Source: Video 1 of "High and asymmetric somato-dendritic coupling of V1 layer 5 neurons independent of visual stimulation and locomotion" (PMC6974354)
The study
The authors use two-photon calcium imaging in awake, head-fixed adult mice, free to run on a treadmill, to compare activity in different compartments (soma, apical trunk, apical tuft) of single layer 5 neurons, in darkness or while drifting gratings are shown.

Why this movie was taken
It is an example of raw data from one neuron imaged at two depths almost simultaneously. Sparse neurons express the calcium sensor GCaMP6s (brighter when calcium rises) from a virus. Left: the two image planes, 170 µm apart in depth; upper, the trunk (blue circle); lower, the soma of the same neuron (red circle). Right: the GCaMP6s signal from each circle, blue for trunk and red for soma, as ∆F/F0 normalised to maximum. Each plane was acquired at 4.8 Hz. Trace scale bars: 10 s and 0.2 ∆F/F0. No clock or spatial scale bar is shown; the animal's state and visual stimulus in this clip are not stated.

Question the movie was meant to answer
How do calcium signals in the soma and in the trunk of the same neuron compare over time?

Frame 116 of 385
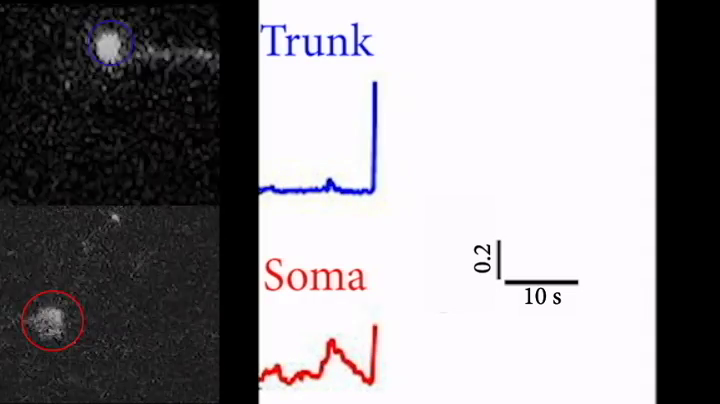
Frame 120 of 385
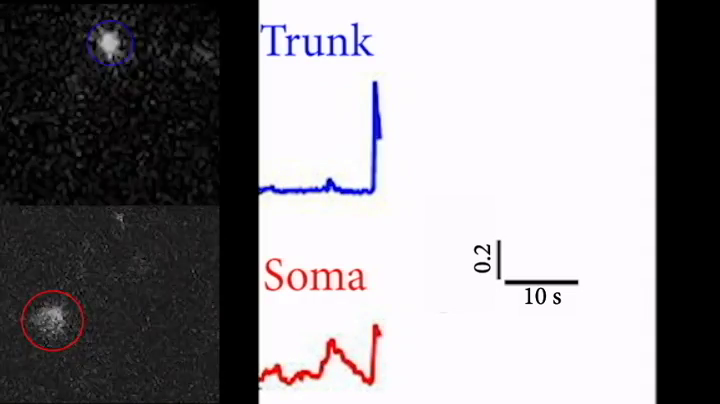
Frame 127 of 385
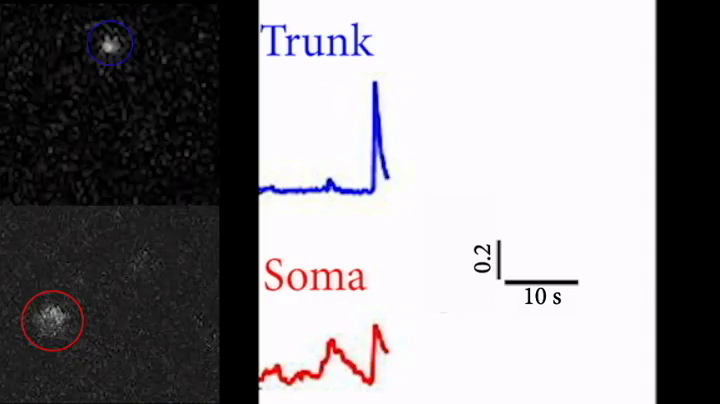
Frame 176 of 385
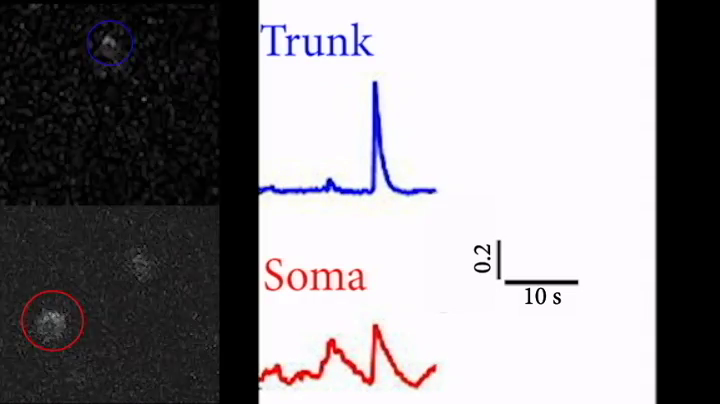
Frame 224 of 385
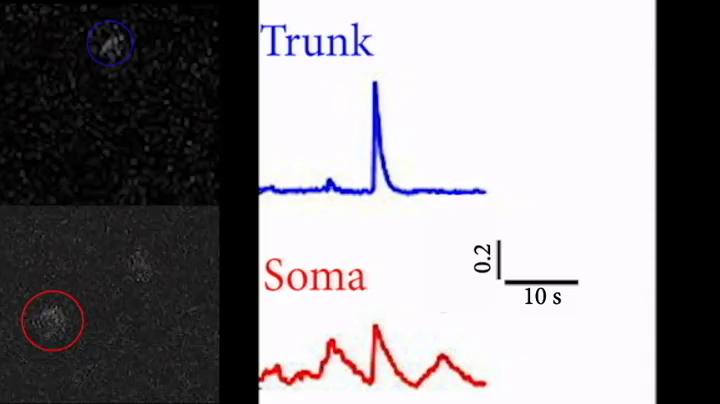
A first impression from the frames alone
Soma and trunk change in opposite directions between two burst-like events. Frames: the first event raises the trunk by about 0.55 and the soma by about 0.3; the second raises the trunk by about 0.4 and the soma by about 0.4. The thin process beside the trunk also peaks lower in the second. Separate normalisation cannot cause this, because each compartment is compared with itself. Established: dendritic calcium entry depends on spike frequency, local input and inhibition. Inference: dendritic gain may have changed between events, for example through inhibition, dendritic input or burst frequency versus spike number. A fixed soma-to-trunk transfer function, even a nonlinear one, would not give this reversal. With only two events, a focus shift in the trunk plane or a peak missed between samples could contribute.

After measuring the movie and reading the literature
Soma and dendrite peaks rank differently between bursts
In one mouse visual cortex neuron, the first of two large calcium events was bigger in the main dendrite and smaller in the cell body than the second, which is real but is one pair among ordinary scatter that the paper itself plots.

What cannot be tested comes first: the clip has no spike recording, no reference dye and no manipulation of inhibition, so the cause of this difference is open. It rests on one pair of large events in one neuron.

The observation itself is real. The plotted trunk peak is about 0.55 in the first event and 0.40 in the second; the soma is about 0.3 and then 0.42. In the image panels the soma is brighter in the second event in 6 of 6 matched samples and the trunk in the first in 6 of 6. Among the six somatic events in the clip, this is the only clearly reversed pair of 15.

Some measurements weaken it. The raw trunk differs by only 10% at peak and is nearly equal in the next sample; the thin process differs in one sample only. Display compression may explain the weaker raw contrast, but that is inference. One spot in the soma plane falls by a quarter with the trunk, which argues against a focus shift confined to the trunk plane; a second spot shows no consistent fall, and neither is proven to belong to this neuron. Resting trunk brightness is equal before both events and there is no sideways jump, but depth motion during an event is not excluded.

The second somatic event is flat-topped for about a second, whereas the first falls at once. The simplest inferred reading is a brief fast burst first and a longer, slower train second. Slice data in the paper fit: with somatic drive the distal dendrite responds only above about 50 Hz, while the soma reports lower rates. After the second sample, however, the raw trunk decays are alike, so I put this at about 50%. The reader's argument against any fixed transfer function holds only for a static peak-to-peak curve. A true gain change stays possible without direct evidence.

The paper already plots this. Its example soma-trunk scatter includes numbered events 1 and 4, which reverse. The pooled scatter of 858 transients from 11 neurons is wide, r = 0.74, the lowest pairing, and per-event residuals do not change with running or visual stimulation. A toy model with that correlation gives reversals this large in about 5% of random pairs: uncommon, not surprising. Other supplements opened do not contradict this. Video 2 has one weaker trunk-tuft case.

Nothing new remains beyond a single example of published scatter.

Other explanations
(a) True change of dendritic gain by inhibition or tuft input: about 20%. For: the paper names active inhibition as a possibility. Against: nothing in the movie separates gain from spike pattern; residuals in the paper do not depend on locomotion or visual stimulation. 
(b) Focus or depth motion: about 12%. For: no reference channel in the movie; resting widths differ slightly; of the two soma-plane spots only one falls clearly. Against: equal trunk resting brightness, no lateral jump, one spot in the other plane falls with the trunk; authors report tdTomato motion correction. Motion during the event itself is not excluded. 
(c) Sampling phase at 4.8 Hz, indicator nonlinearity, residual calcium at E1 onset: about 18%. For: the thin-process difference is one frame, the raw trunk is nearly equal by the second frame, and the E1 soma starts on a falling tail. Against: the plotted trunk is lower in E2 over five samples, and the soma is larger in E2 in 6 of 6 samples with either baseline. 
(d) Separate normalisation: rejected, because each compartment is compared with itself.

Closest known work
PMC6974354 (source, opened): same cell type, same measurement, same kind of reversal in a numbered example and wide population scatter; it only lacks comment on this pair. Nothing is left as new beyond that. 
PMC13475495 (opened in passages): hippocampal CA3, dendrite and soma event amplitudes correlated with scatter, events with high dendrite/soma ratio separated from slow global ones; different cell type. 
Not opened, abstract openings only: PMC11452489 (plateaus dominate optical calcium transients); PMC4358988 (V1 layer 5 bursting and dendrites). 
Beaulieu-Laroche et al. 2019 and Kerlin et al. 2019 are cited by the source; searches did not return them.

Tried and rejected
Display clipping: no pixel above 245, but the trunk core is flat at 175-193, so raw trunk ratios may be compressed. 
Missed single sample: rejected for the plotted trunk, not for the thin process. 
Are the soma-plane spots this neuron's? Outside the two big events, spot 1 correlates with the trunk (r 0.32, shift-null 95% 0.13) but not above null with the soma (0.24 vs 0.34); spot 2 with both (0.38 vs 0.21; 0.30 vs 0.21). Plausible, not proven. 
Video 2 trunk digitisation was first contaminated by its label and redone. 
Rarity: Gaussian toy with r = 0.74 gives 23.5% discordant pairs; about 5% of random pairs discordant at this size, 9% of pairs where both change that much (sd 0.25 assumed). The clip's own rate is 1 of 15. So a reversal this large is uncommon, though expected in 858 transients. 
Correction to my first version: the interval between events is about 32 s, and the second soma-plane spot and the raw trunk decay do not support the reading.

